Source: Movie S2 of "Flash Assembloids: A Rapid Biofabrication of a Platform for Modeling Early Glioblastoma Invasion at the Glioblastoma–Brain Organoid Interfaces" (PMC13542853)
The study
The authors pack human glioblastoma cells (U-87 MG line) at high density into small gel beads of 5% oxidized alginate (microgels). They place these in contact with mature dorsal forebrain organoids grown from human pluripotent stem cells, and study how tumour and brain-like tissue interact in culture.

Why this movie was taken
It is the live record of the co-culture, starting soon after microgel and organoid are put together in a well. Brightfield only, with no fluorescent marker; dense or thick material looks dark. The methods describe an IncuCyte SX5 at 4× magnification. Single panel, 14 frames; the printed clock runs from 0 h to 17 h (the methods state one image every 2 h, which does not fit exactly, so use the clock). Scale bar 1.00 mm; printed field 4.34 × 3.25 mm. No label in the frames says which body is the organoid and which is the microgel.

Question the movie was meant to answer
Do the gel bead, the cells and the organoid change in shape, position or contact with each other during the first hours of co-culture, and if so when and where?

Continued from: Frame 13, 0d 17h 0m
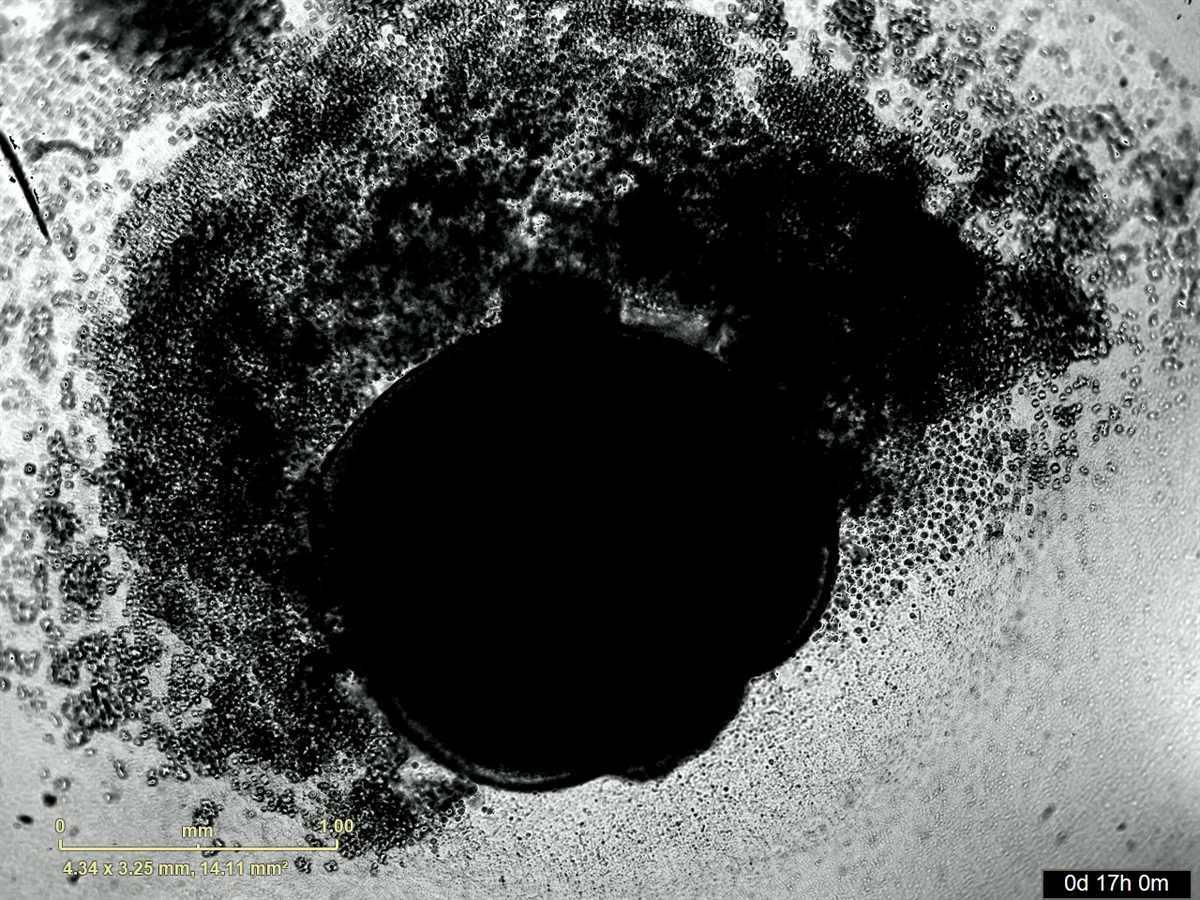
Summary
The system pairs a compact neural tissue with tumour cells held in a weak, degradable gel; identities are inferred from texture. At 0 h the probable microgel met the organoid along one side. Over 4–5 h it sagged or swelled, thinned and became more translucent, with its cells still round. Containment failed between 5 and 8 h: the bounded side lobe vanished by 6 h, then the smooth, dense rim on the other flank gave way. By 10 h a cell-rich sheet had spilled along that flank, far faster than glioma cells migrate, so gel slumping is the likeliest cause. During the collapse (6–8 h) the organoid turned by about 17° as a rigid body.

From about 12 h spreading reversed. Outer margins drew inward, clusters were left across clear gaps, and dense patches merged by 16 h, probably as freed cells adhered and pulled together. The slow inward drift continued to 17 h. The organoid kept its compact, roughly 1.8–1.9 mm form while moving about 0.4 mm into the tumour mass, fastest during the collapse (0.06 mm/h) and at 0.02–0.03 mm/h after 10 h.

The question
The movie answers this partly. Shape, position and apparent contact clearly change. The microgel deforms by 4 h, loses its boundary between 5 and 8 h, and changes from a one-sided neighbour (0 h) to a cell mass around much of the organoid (10–17 h). Tumour cells are redistributed, then gather from about 12 h (13 and 16 h frames). The organoid rotates once, at 6–8 h, and moves toward the mass without clear reshaping.

Brightfield projection cannot show whether overlapping tissues touch, adhere or exchange cells, so invasion is untested. Cell pulling is inferred; settling, focus changes and disturbance remain alternatives, and one recording cannot show that the sequence is typical.

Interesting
1. The gel fails abruptly after hours of creep. Its network may cross a mechanical threshold as calcium or polymer is lost; related oxidized-alginate beads kept their form in calcium chloride but dissolved within a day in phosphate-buffered saline (PMC12697820). Real movement: high confidence; cause: low to moderate. Image fluorescent alginate, with and without cells, in calcium-adjusted medium alongside rheology.

2. The organoid moves fastest, and turns, while the gel collapses, then slows as the tumour material gathers. This favours early drag by flowing gel; contractile tumour tissue may sustain the later drift. The dark knob beside it did not turn, so it is probably not a rigid lobe. Movement: high confidence; late towing: low. Compare myosin inhibition, integrin or N-cadherin blocking, and a bead replacing the organoid.

3. Outlying cells form separate clusters by 17 h, while the loose fringe beside the organoid stays mostly round and single. In the companion movie, similar material with no organoid in view also breaks into clusters and compacts, its cover falling from about 88% of the field at 10 h to 69% at 16 h. Gathering therefore probably depends on cell density and mutual adhesion rather than organoid contact. Confidence: moderate, since that movie's conditions are inferred and it starts already spread. Track labelled cells at several densities, with and without an organoid, with viability staining.

